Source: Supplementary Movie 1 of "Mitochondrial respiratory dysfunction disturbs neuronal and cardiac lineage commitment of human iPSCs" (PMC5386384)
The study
The authors made iPSC lines from a healthy control and from two patients with the heteroplasmic mitochondrial mutation m.3243A>G, including two isogenic lines from one patient with about 40% and about 90% mutant mtDNA. They differentiate the lines into cardiomyocytes and neurons and test whether mutation load affects this.

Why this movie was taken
It belongs to a set (Movies S1-S3) of live cultures after directed cardiac differentiation (stepwise Activin A, BMP4/bFGF, DKK-1, then maturation medium). The file does not say which line is shown; by order it is probably the healthy Control line, but this is unsure. Greyscale, apparently transmitted light, with no fluorescent marker mentioned. Single field inside a black border. Day of differentiation at filming, frame interval, playback speed and scale are not given; no clock or scale bar is visible in the first and last frames.

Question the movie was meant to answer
Do the differentiated cells show spontaneous contraction, and if so, where in the field and with what rhythm?

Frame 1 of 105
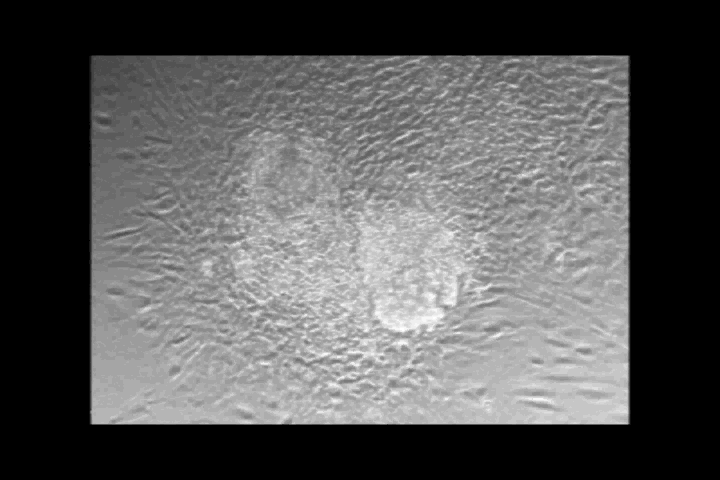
The culture is a mixed, differentiated sheet in which iPSC-derived cells have piled into dense mounds surrounded by flatter cells. Two thick, tightly packed mounds sit near the centre, the one on the right with a sharply bounded, refractile lower margin. Crowded cells merge outward into sparse, elongated, spindle-like cells, probably fibroblast-like or other stromal derivatives, though shape alone cannot identify them.

In cardiac differentiation generally, Activin A and BMP4 drive cells toward mesoderm and DKK-1 then blocks Wnt signalling to favour cardiac fate. Cardiomyocytes that form can beat without nerves: pacemaker-like cells depolarise spontaneously, gap junctions spread the action potential, and calcium entry triggers further release from the sarcoplasmic reticulum, letting myosin pull on actin. Mitochondrial ATP powers the cross-bridges and the calcium pumps that permit relaxation, which is why the m.3243A>G mutation, in a mitochondrial tRNA-Leu gene, might matter.

The movie asks whether any of these cells contract, and whether they do so together and regularly. One still cannot show that, nor whether this instant is rest or shortening. The dense mounds are plausible sites of beating, and the thin surrounding cells may be pulled passively if attached to them.

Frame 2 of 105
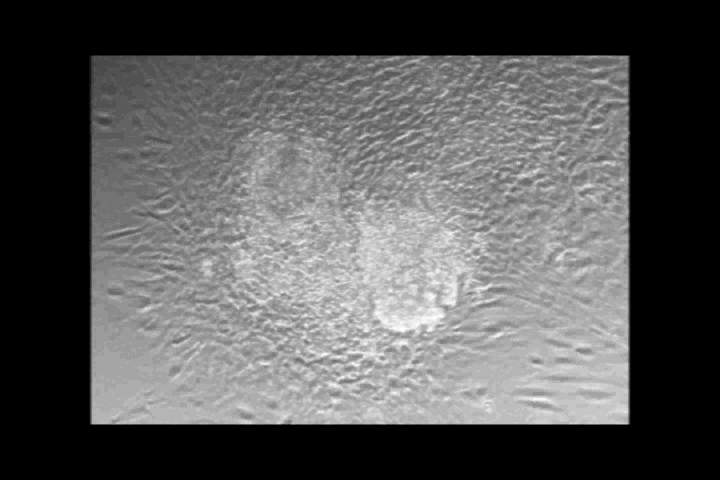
The mounds and the cells around them did not visibly shorten or shift over this single frame step. The refractile lower margin of the right-hand mound keeps its outline, and the spindle-shaped cells beside it stay in place, so nothing is tugging on them detectably. The slightly crisper texture is probably video compression, since no cell boundary moves with it.

This fits muscle between beats, when calcium has been pumped back into the sarcoplasmic reticulum or out of the cell and few cross-bridges are engaged. It fits equally well with tissue that does not contract at all, or with a step too short to catch movement, because the frame interval is unknown. The pair therefore gives a stationary reference shape for judging later displacement, but says nothing yet about whether cardiomyocytes are present or what their rhythm is.

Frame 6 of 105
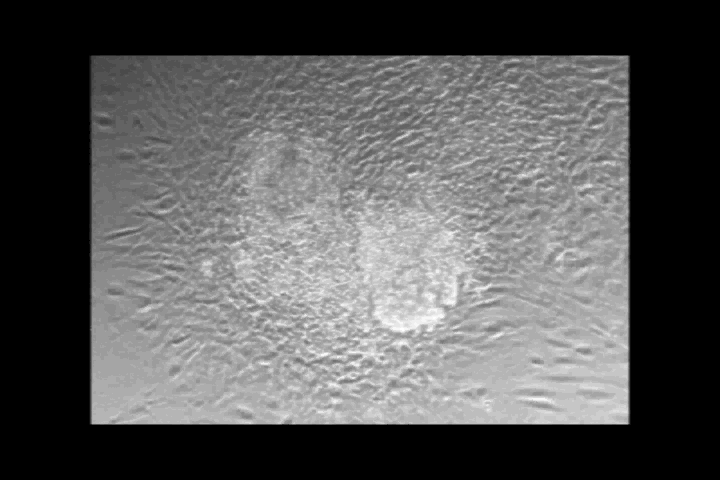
The tissue stays mechanically quiet up to this frame, with no contraction that can be told apart from noise. The cells inside the right-hand mound, the elongated cells beside it and the isolated spindle cells farther out all keep their positions. If the mound shortened while attached to these neighbours, they should be drawn toward it, and they are not. Fine texture inside both mounds differs slightly, but without a consistent direction, so it is more likely compression than sarcomeres shortening.

The resting shape is therefore now steadier as a reference. If cardiomyocytes are present, they could be in diastole, slowly depolarising toward the next action potential with calcium low, but that is a guess. Frames 2 to 5 repeat one image, so the file holds no hidden movement between these two samples. A beat too weak to see in the mound interior, or non-beating tissue, also fits. No rhythm can be read yet.

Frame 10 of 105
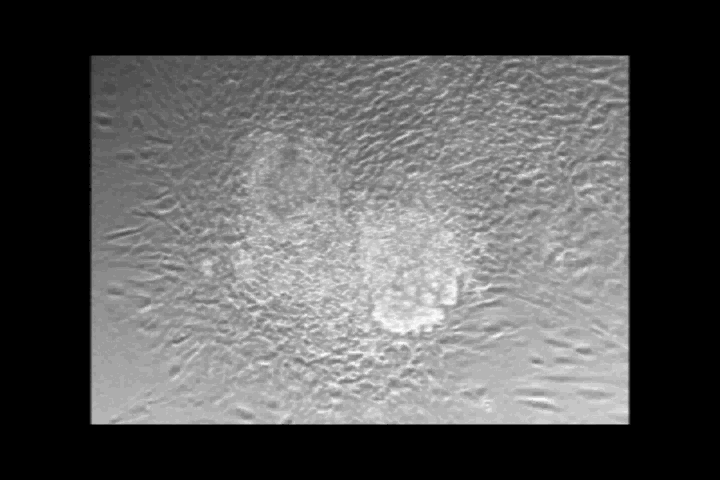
The right-hand mound has begun to contract. Since the previous image its lower part has shifted as one sheet away from the spindle cells and toward the refractile margin, by about 1% of the mound's width on average and about 2% at most. The rounded lumps, probably single cells or small clusters, stand out because the tissue carrying them has moved and perhaps thickened. Smaller movements in the tissue bridging the two mounds and in the nearest spindle cells run toward this mound from opposite sides. Such converging motion is what active shortening should produce, and neither stage drift nor compression would give it.

Most likely a group of cardiomyocytes has fired: an action potential opens L-type calcium channels, released calcium binds troponin, and myosin pulls on actin. No marker confirms the cell type. The onset falls within one image step, so several cells must have been recruited together, probably through gap junctions. One onset gives no rhythm yet.

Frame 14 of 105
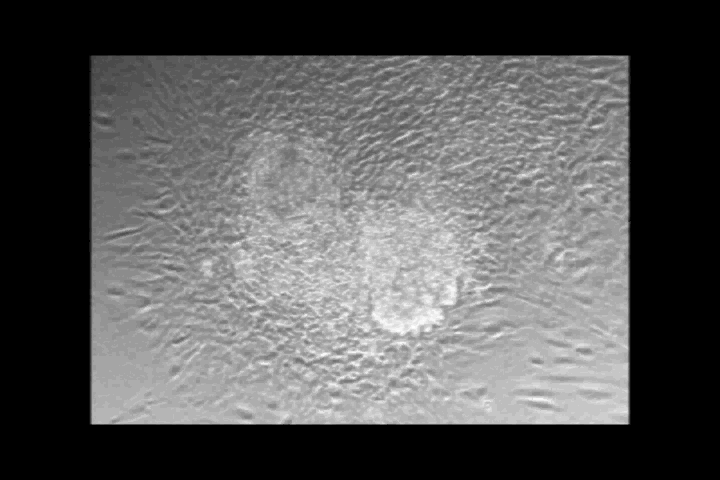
The mound is still contracting, not relaxing. Its lower part has moved further in the same direction, now by about 2% of the mound's width on average and between 3 and 4% at most. The increase is smaller than in the preceding step, so shortening is slowing as the muscle nears its limit. The lumps inside look finer because they have been carried along and repacked against the refractile margin.

The neighbours now clearly bear the load. The tissue between the mounds is drawn toward this mound by roughly a third of its displacement, and the nearest spindle cells by about a sixth, while spindle cells farther out do not move measurably. The upper half of the mound moves about a third as much as the lower half, so the force is greatest near the refractile margin. Calcium is presumably high throughout this phase, keeping cross-bridges cycling. Whether the upper half contracts weakly or is only dragged cannot be told.

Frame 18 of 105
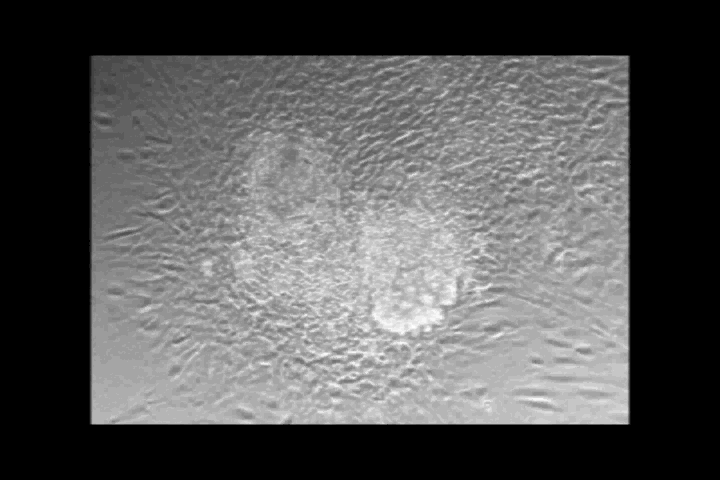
The mound is now held in its contracted shape, with almost no further shortening since the previous image. Its lower part remains displaced by about 2% of the mound's width, and by up to about 4% in the interior. This shape has its own anatomy: separate lumps stand out, a dark crease crosses the tissue above them, the gap beside the block at the stepped edge has closed and the refractile margin is notched. These are features of tissue pushed together on one side and stretched on the other.

The surroundings confirm the pull. Spindle cells beside the mound, the sheet above it, the cells just below it and the bridge to the other mound are all drawn slightly toward it from different sides. The left-hand mound shifts about a tenth as much or less, toward the right-hand one, so it is probably tugged passively. At this turning point calcium release and calcium removal should be roughly balanced.

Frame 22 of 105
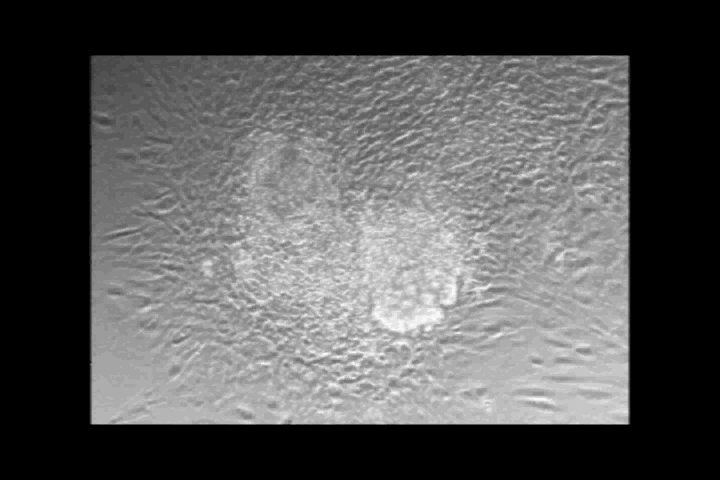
The mound is relaxing. About half of the displacement has gone within one image step, and the lower part now lies only about 1% of the mound's width from its resting position. The refractile rim looks smoother and the dark gap beside the block has begun to reopen, as tissue that was pushed toward the margin slides back.

The neighbours recoil at the same time: the bridge between the mounds and the nearest spindle cells have returned about half way. Their return with the mound, with no lag that these images can resolve, suggests an elastic coupling through cell contacts and matrix. In cardiomyocytes generally, relaxation begins when SERCA pumps calcium back into the sarcoplasmic reticulum and the sodium-calcium exchanger exports the rest, so that troponin lets go and cross-bridges detach. The pumping needs ATP, but relaxation seen here says nothing about which line this is.

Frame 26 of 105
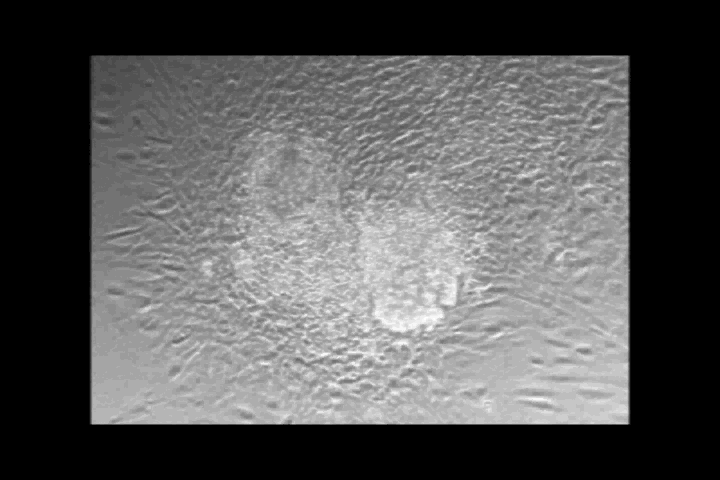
Relaxation is nearly complete. Only about 15% of the contracted displacement remains in the right-hand mound, so its lumps blend back into a finer texture, the crease fades and the dark gap beside the block at the stepped edge is open again. The bridge between the mounds and the nearest spindle cells are close to their resting places, so little pull is now passing to them.

The return slows as it nears the resting shape: about half of the displacement was lost in the step before, and about a third in this one. That tapering is typical of muscle whose calcium is being cleared at a falling rate, and of stretched neighbours giving back less and less elastic force. Tissue friction could produce the same curve. The resting shape is the one seen in the first frames, which means the contraction left no lasting deformation that can be detected.

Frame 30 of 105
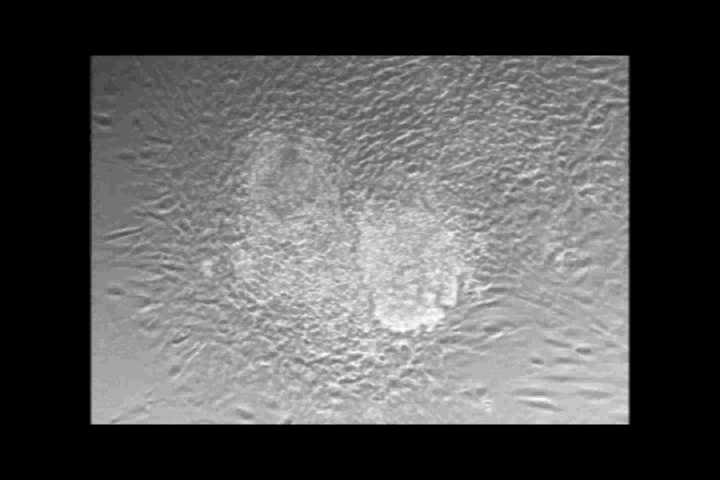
The mound is back at rest, which completes one full beat. The remaining displacement is under a tenth of that at the height of contraction, close to noise, and the spindle cells and the bridge between the mounds have stopped moving. The margin, the gap beside the block and the texture inside match the opening frames.

The beat's time course can now be read in frames. It began between frames 6 and 10, was largest around frames 14 to 18 and ended by about frame 30; for about 13 frames the mound was more than half displaced. Shortening and relaxing took similar times, with only a short hold between them. If playback is real time at 25 to 30 frames per second, a guess, each phase took about 0.4 to 0.5 seconds. In other work, single iPSC-derived cardiomyocytes took about 0.16 to 0.45 seconds to contract and 0.2 to 0.6 to relax [PMC3984432], so the twitch would be an ordinary one.

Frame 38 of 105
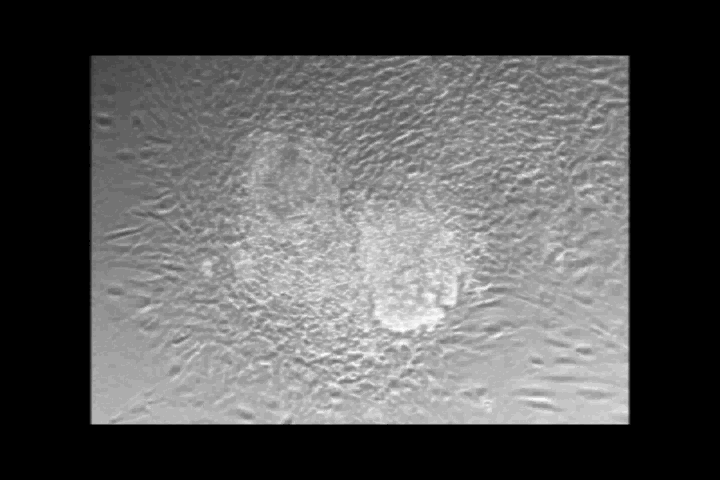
The right-hand mound stays relaxed over these eight frame steps. Its cells, the bridge to the other mound and the spindle cells fanning out from it hold their resting positions to within noise. Slight softening of texture in the flatter sheet carries no cells with it, so it is a compression effect. No other part of the culture beats on its own in this interval.

This is the diastole that follows the beat. In pacemaker-like cardiomyocytes generally, the membrane first recovers from the action potential, then drifts toward threshold as HCN channels and calcium cycling supply a small inward current. How long that takes sets the rate. In other work, single iPSC-derived cardiomyocytes beat about 12 to 66 times a minute and spent most of each cycle relaxed [PMC3984432], so a wait longer than the twitch itself would be expected here. One beat gives no rhythm yet.

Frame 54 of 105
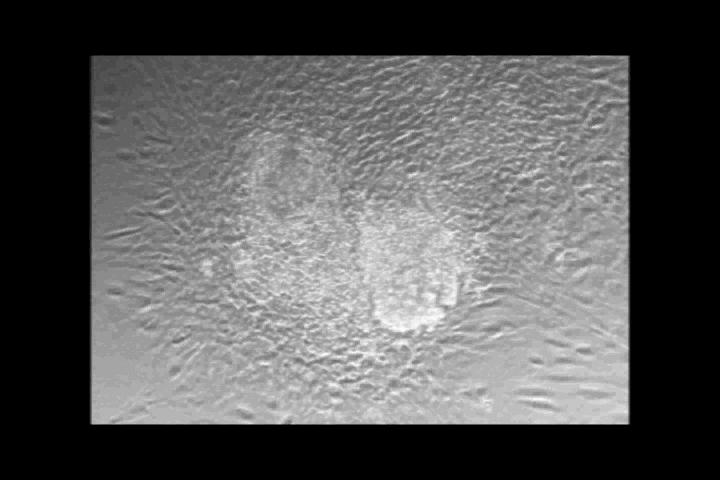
The culture remains relaxed through the middle of the movie, with no new beat and no spread of movement between cells. The right-hand mound, the bridge to the other mound and the nearest spindle cells stay in their resting positions throughout these sixteen frame steps. The crowded sheet changes slightly in sharpness, but its cells do not shift together.

The quiet period since the beat ended has now lasted about as long as the beat itself. The resting shape is remarkably constant, with no slow creep of the mound or its neighbours. Cardiomyocytes in diastole should behave this way, since calcium is low and few cross-bridges are engaged, so the surrounding tissue carries only its steady resting tension. Nothing else in the field twitches in this interval, so there is no sign of a second, independently paced group of cells. Whether the mound will fire again at a regular interval cannot be told from one beat.

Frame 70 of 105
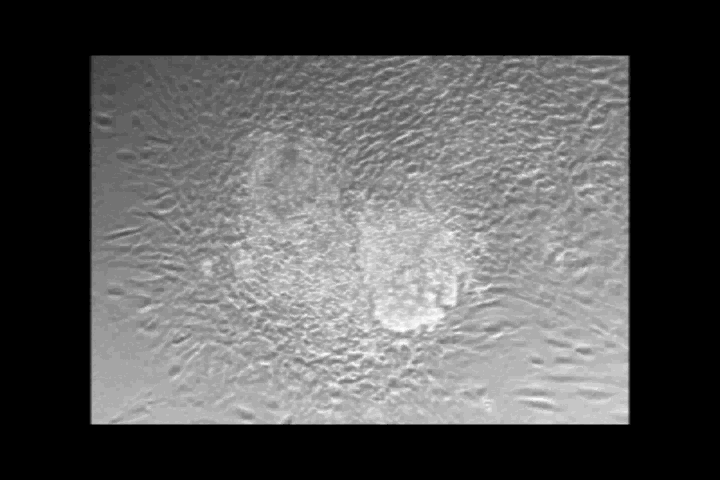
The mound is still in diastole, with no contraction over these sixteen frame steps. Its interior, the refractile margin and the spindle cells beside it hold their places. In the crowded sheet above and beyond the mound, ridges and cell outlines keep their spacing and only their sharpness varies, so no cells there pull together.

The rest since the first beat has now lasted about 40 frames, longer than the roughly 20 to 24 frames that the whole beat took. A cycle spent mostly at rest suits pacemaking by slow depolarisation: the membrane must climb to threshold before the next action potential, while the sarcoplasmic reticulum refills with calcium. The stillness before firing is also informative. No slow pre-shortening appears, so the trigger is probably electrical and abrupt rather than a gradual rise in tension. That inference is limited by images renewed only once every four frames, and by the lack of any voltage or calcium signal.

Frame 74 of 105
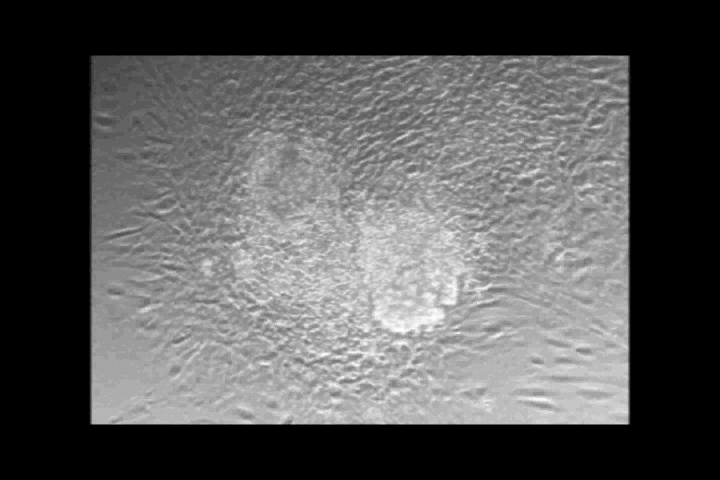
The right-hand mound starts a second contraction. Its lower part has moved again away from the spindle cells toward the refractile margin, by about 0.6% of the mound's width, small but several times the noise and in the same direction as the first beat. The margin's crisper border is the visible sign. The tissue bridging the mounds has begun to move toward this mound, whereas the spindle cells have not yet been pulled measurably, probably because the force is still small.

The same cells appear to have fired again without any outside stimulus seen in the field, which is what spontaneous pacemaking should look like. The first beat began between frames 6 and 10 and this one between frames 70 and 74, so the cycle is about 60 to 68 frames long and the mound was at rest for roughly 40 of them. One interval gives a period but cannot show whether it repeats evenly.

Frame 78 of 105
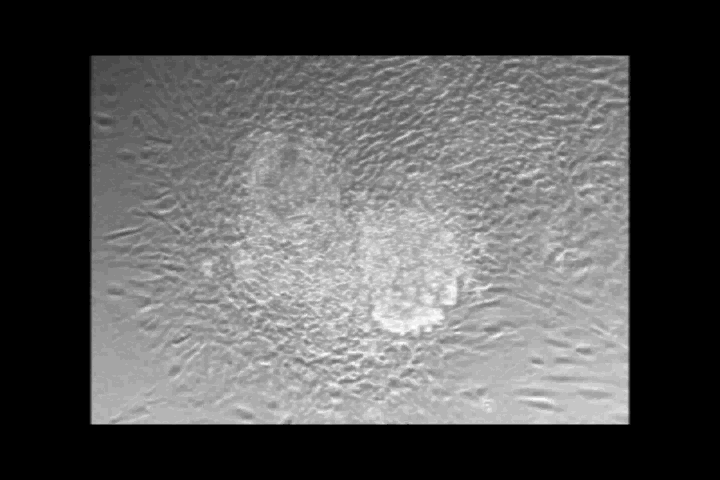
The second contraction is in full development. The lower part of the right-hand mound is now displaced by about 1.7% of the mound's width, nearly three times as far as one image earlier, in the direction taken by the first beat. The notch and bright lump at the refractile margin mark tissue being pushed against it, and the lumps inside have shifted with the sheet that carries them.

The load again reaches the neighbours. The tissue between the mounds moves toward this one by more than a third as much, and the nearest spindle cells are drawn in slightly, while those farther out stay still. The mound and its attached neighbours rise in the same image step, so any conduction or mechanical delay is shorter than these images can resolve. Recruitment through gap junctions would be fast enough, but connexins are not shown. The repeat of the same notch and lump pattern argues strongly that one fixed group of cells is responsible.

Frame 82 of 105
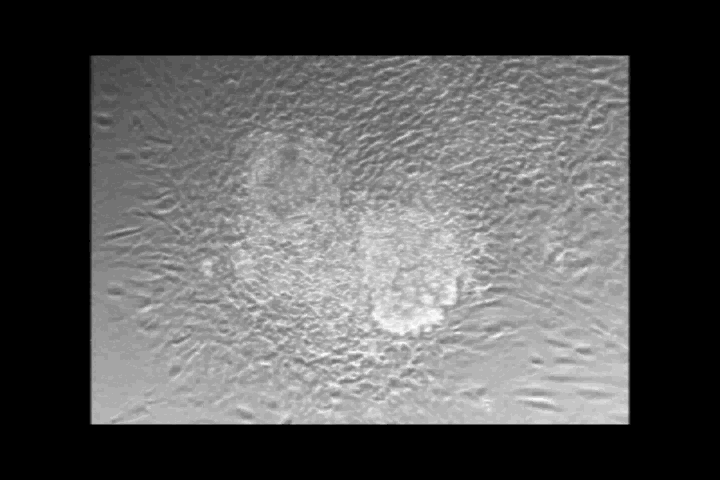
The second contraction is now as strong as the first was. The lower part of the right-hand mound is displaced by about 2% of its width on average and up to about 4%, and the whole pattern of movement, including its direction at each place, is nearly identical to that at frame 18. The dark crease, the separate lumps, the closed gap beside the block and the notched margin have all come back, so they belong to the contracted shape.

Muscle that reaches the same displacement on both beats is probably recruiting the same cells with a similar calcium release each time, with the sarcoplasmic reticulum having refilled during the long rest. The bridge between the mounds and the nearest spindle cells are pulled in again, and the left-hand mound shifts only slightly toward the active one. The cells below and above the mound also move inward, so the tissue is being gathered toward one focus.

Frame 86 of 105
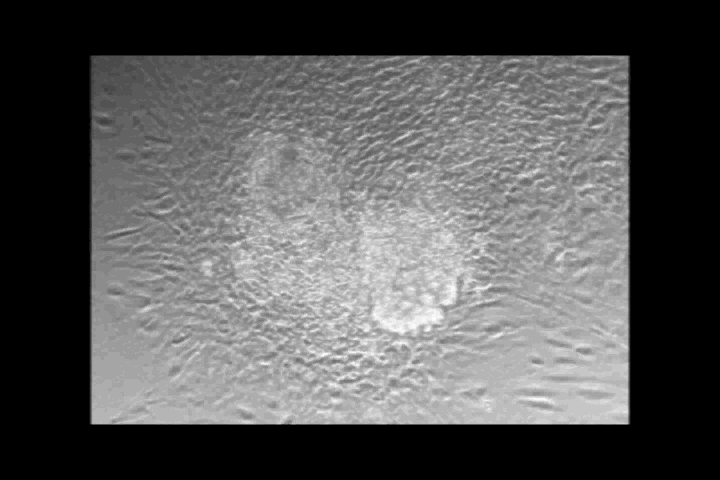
The mound has begun to relax from its second contraction. About a fifth of the displacement has been lost in this image step, so its lower part is still held about 1.7% of its width from rest, and the dark crease and separate lumps remain visible. The smoother, fuller look of the margin fits tissue that is starting to slide back from it.

The tissue bridging the mounds and the nearest spindle cells ease outward as well, by about a third and a sixth of their displacement. Force falling slowly at first is expected, because calcium must drop far enough for troponin to release before most cross-bridges detach. The crease lasts while the mound is still largely shortened, which ties it to the contracted state rather than to a fixed boundary. Passive recoil of the stretched neighbours probably helps to pull the muscle back out.

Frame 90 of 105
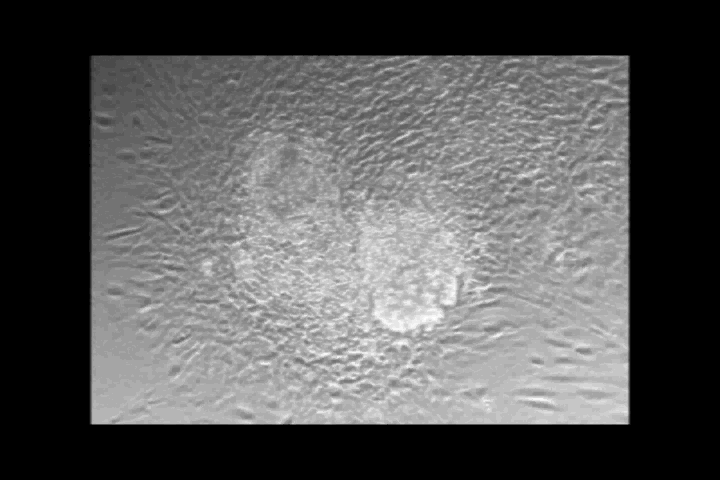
The mound is relaxing quickly. About three quarters of the contracted displacement has now gone, leaving the lower part about 0.6% of the mound's width from rest. The lumps blend back into a finer texture, the dark crease has largely faded, the notch in the margin has smoothed and the gap beside the block reopens, just as they did after the first beat.

The tissue between the mounds and the nearest spindle cells have mostly returned too, so the pull on them has fallen with the muscle's force. The crease flattening as the mound lengthens shows that it is a fold made by shortening. In cardiomyocytes generally, this fast phase reflects SERCA and the sodium-calcium exchanger clearing calcium while cross-bridges detach. Falling from the peak to about a quarter of it took about eight frames in this beat and similarly long in the first, so relaxation runs at much the same speed each time.

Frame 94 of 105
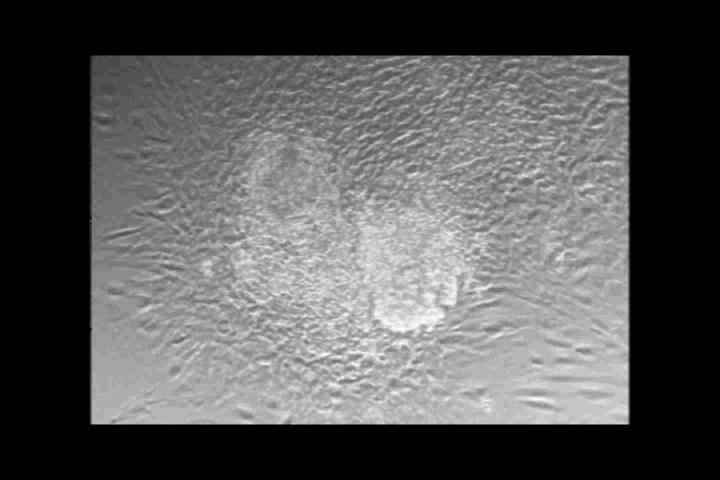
The mound has returned to rest after its second beat. The remaining displacement is only about 6% of that at the height of contraction, near the noise, and the bridge between the mounds and the nearest spindle cells have stopped moving. The largest rounded lump stands in its resting place with the darker gap beside it, the arrangement seen in the first frames.

The second beat repeats the first in site, direction, size and duration, with the mound again more than half displaced for about 13 frames. Half-shortening came at about frames 9 and 76 and half-relaxation at about 22 and 88, so the two beats are about 66 frames apart by either measure. Return to the same resting shape means that neither beat left a lasting strain. It also means that calcium removal kept up, since incomplete relaxation would leave some residual shortening. This is one interval only, so regularity cannot be judged.

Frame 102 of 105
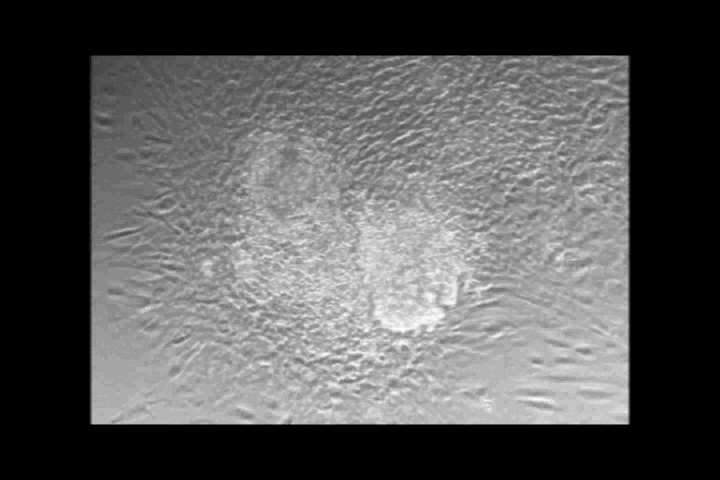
The mound rests in diastole as the movie nears its end, with no third beat begun. The cells inside it, the spindle cells alongside and the ridge and dark-bordered cell above all hold their resting positions to within noise. General softening of outlines, in the flatter sheet and isolated spindle cells too, is a compression effect.

A next beat would be expected around frame 140 if the 66-frame cycle repeated, beyond the end of the file, so this quiet is not a missed beat. If playback is real time at 25 to 30 frames per second, a guess, the two beats are about 2.2 to 2.6 seconds apart, or 23 to 27 beats a minute. That lies within the 12 to 66 a minute measured for single iPSC-derived cardiomyocytes in other work [PMC3984432]. A slow or fast rate here could not be blamed on the mutation, since the line is unconfirmed, the time scale is unknown and no cardiac marker is shown.

